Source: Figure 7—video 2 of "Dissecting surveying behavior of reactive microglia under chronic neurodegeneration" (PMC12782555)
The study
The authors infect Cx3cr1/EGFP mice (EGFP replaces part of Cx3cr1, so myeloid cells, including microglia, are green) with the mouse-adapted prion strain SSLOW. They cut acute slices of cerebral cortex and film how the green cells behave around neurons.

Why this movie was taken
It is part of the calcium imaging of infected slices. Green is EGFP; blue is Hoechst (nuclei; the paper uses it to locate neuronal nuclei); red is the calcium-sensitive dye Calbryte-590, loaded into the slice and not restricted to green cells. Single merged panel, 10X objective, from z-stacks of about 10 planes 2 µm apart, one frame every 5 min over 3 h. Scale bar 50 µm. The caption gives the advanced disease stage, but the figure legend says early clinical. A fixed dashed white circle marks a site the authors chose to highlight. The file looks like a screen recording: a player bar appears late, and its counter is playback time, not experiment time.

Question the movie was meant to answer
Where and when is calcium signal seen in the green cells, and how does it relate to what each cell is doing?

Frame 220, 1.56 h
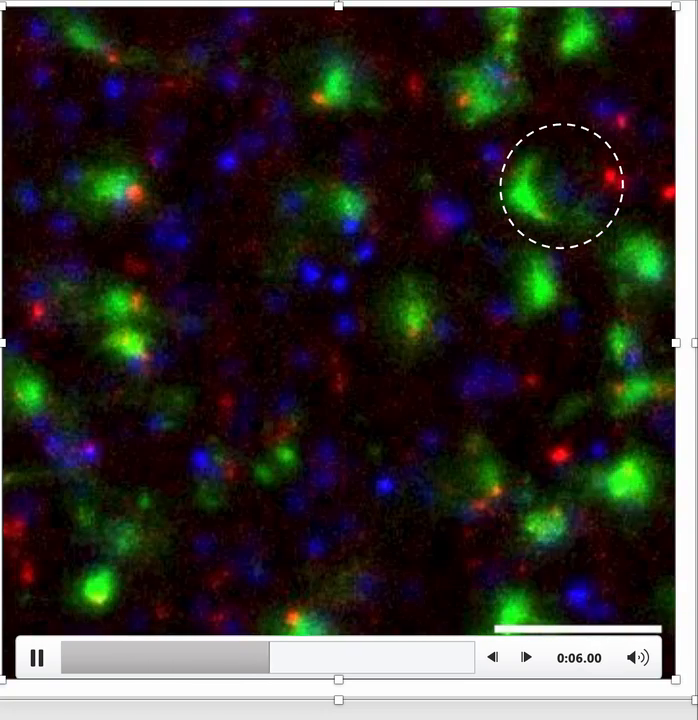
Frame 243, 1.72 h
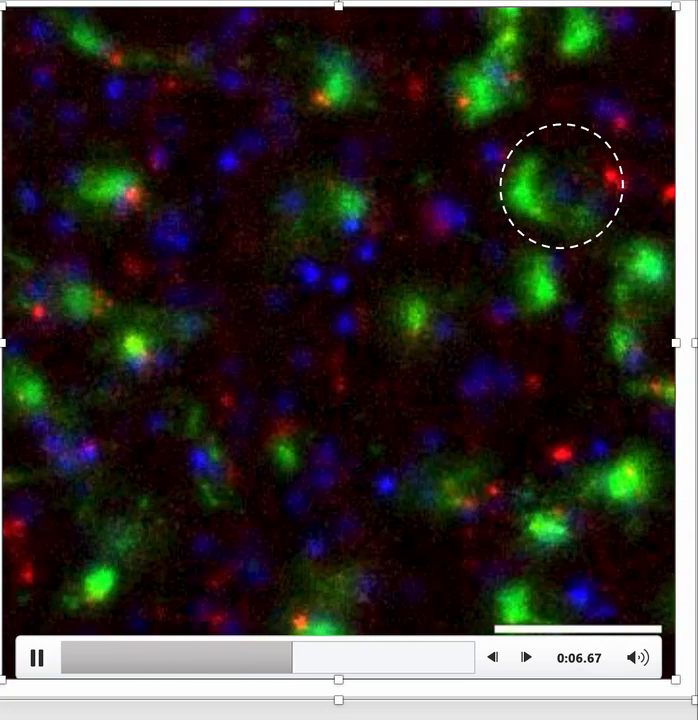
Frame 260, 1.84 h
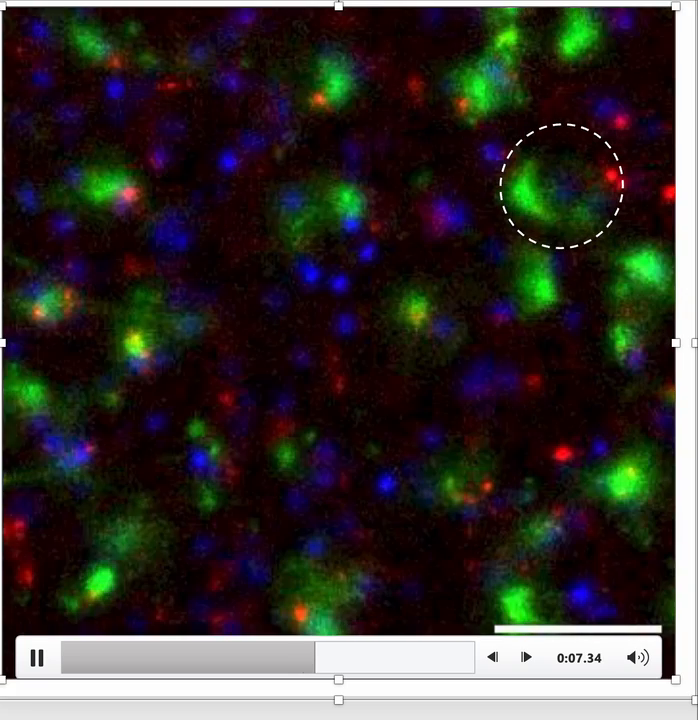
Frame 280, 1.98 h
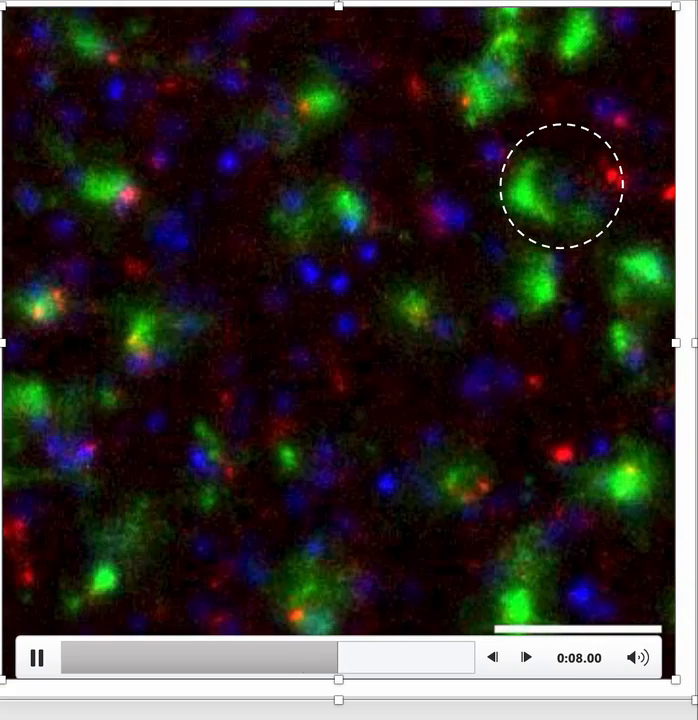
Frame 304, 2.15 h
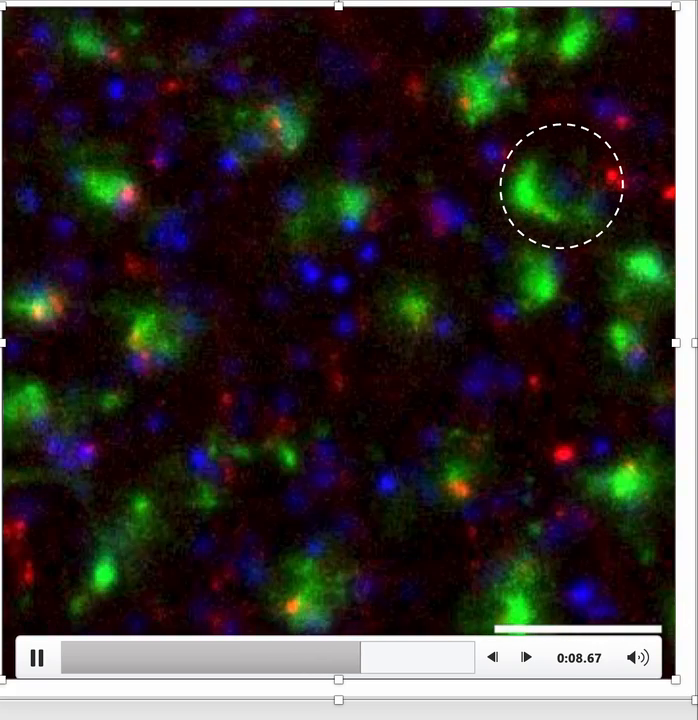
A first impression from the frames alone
A stationary, spotless microglia gains central Calbryte signal as it turns from a ball into a star-like shape. Seen: this cell is round and almost pure EGFP until about 1.56 h. From about 1.7 h its centre also shows Calbryte-590, while its EGFP dims and its outline becomes irregular; some overlap remains to the end. The notes do not describe this. Inference: onset in a cell with no earlier spot and little travel is harder to explain by dye in old cargo, so it could be a calcium rise linked to reshaping. The main rival is that fading, near-saturated EGFP unmasks a Calbryte signal that was always there.

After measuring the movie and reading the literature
Red spot was there from the start
A brain immune cell that seemed to switch on a calcium signal while changing shape already held a red spot from the first image; the spot dimmed, recovered, and then stood out more as the green around it faded.

What could not be tested comes first: no raw calcium stack, z data or microglia-restricted sensor is available, so neither calcium nor the cause of any brightness change can be established. All counts below concern one cell unless stated.

The proposal was that a spotless, stationary microglia gains calcium signal as it turns from ball to star. It fails at its first premise. In the red channel a focus stands out in 35 of 36 images, from the first onward, and never moves more than 1.92 um between images. It was overlooked because it lay in near-clipped green, where the merge looks yellow-green. The authors' t=0 still shows the same yellow centre.

The reader did notice something real. The focus dims at frames 168-208 and brightens about 1.6-fold by 238-298. Almost all of that change is red, not green (0.49 against 0.03 in log units), so fading EGFP does not explain the onset. But the focus mostly returns to its earlier brightness: about 1.2-fold above the first six images (p 0.051), and no different from them after frame 300 (p 0.96). From then on green loss makes it look more orange (+0.31 from green, -0.13 from red). Red/green passes 0.7 in 14 of 18 later images; with either channel held fixed it would do so in only 4 or 5. Both fluctuation and unmasking are needed.

Is the fluctuation unusual? A rise as large occurs in 3 of 17 other tracked cells, all in two other movies, none of five in this one; one may be a tracking swap. This cell's second-half contrast gain (79 to 110) is also the largest of the 18. Whole-cell red rises too, alongside field red. These points count against calling it wholly ordinary.

Reshaping is real: circularity falls from 0.83 to 0.69. Its link to red is weak: step by step rho 0.15, p 0.40; by level -0.33, p 0.052.

The focus is not EGFP leakage: 0 of 4 cells in a movie without stated Calbryte have one, while all 4 other Calbryte movies contain foci at the start. It could be calcium, dye in an organelle, or a lysosomal granule; autofluorescent granules that distort microglial calcium readings are published.

The source paper already plots fluctuating puncta in low-mobility cells. What remains is a coincidence of timing in one cell. The claimed onset in a spotless cell is not real.

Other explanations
1. Real local calcium rise tied to reshaping (about 8%). For: red recovers 1.6-fold as processes appear; level correlation of contrast with circularity -0.33, p 0.052. Against: early brightness was similar; step-by-step correlation 0.15, p 0.40; comparable rises in 3 of 17 other cells. The deciding test, raw stacks or microglia-restricted GCaMP, cannot be run here.
2. Pure unmasking with constant red: rejected for the onset (red part 0.49, green 0.03), supported for the late phase.
3. Focus depth or out-of-plane motion causing the dip: cannot be excluded without z data. A nearby free red spot stays at about 245, which argues against whole-field defocus, but it is near clipping.
4. Bleed-through: rejected.
5. Display ramp: field red rises and can explain some of the whole-cell increase, not the spot.
6. Every dimming cell reddens: rejected; the dimming cell at (337,610) loses contrast, 67 to 45.
7. Autofluorescent or dye-filled lysosomal granule as the identity of the focus: possible, untested.

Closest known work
Nearest: PMC12782555 (opened), same movie; it already plots fluctuating puncta in low-mobility cells. Nothing is left as new except an untested timing coincidence in one cell.
PMC13365027 (opened in passages): same group and dye; prolonged signals in aged microglia irrespective of migration. Same: signal in stationary cells. Differs: aging, no reshaping onset in passages read.
PMC8973892 (opened in passages): CD68-positive lysosomes in microglia hold autofluorescent granules that do not change with UDP and distort somatic calcium readings. It bears on the focus's identity; differs in sensor (GCaMP6s).
PMC4424843 (opened in passages): GCaMP5G, transients in somas and protruding processes after laser injury; none in amoeboid cells over 20 min.
PMC10624656 (abstract only): lysosomal autofluorescence in young microglia.

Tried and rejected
Rejected: spotless start (35 of 36 images); pure unmasking as cause of the onset; bleed-through; universal reddening of dimming cells. Inconclusive: step at frame 220 (circular-shift 8.6%), rise over the first six images (p 0.051), contrast-shape level correlation (p 0.052). My first report said unmasking was the main cause; the added test limits that to after about frame 300. Limits: clipped 8-bit colours from a compressed screen recording; automatic tracks may swap cells; tests on autocorrelated images overstate significance; non-infected calcium movies are not available.

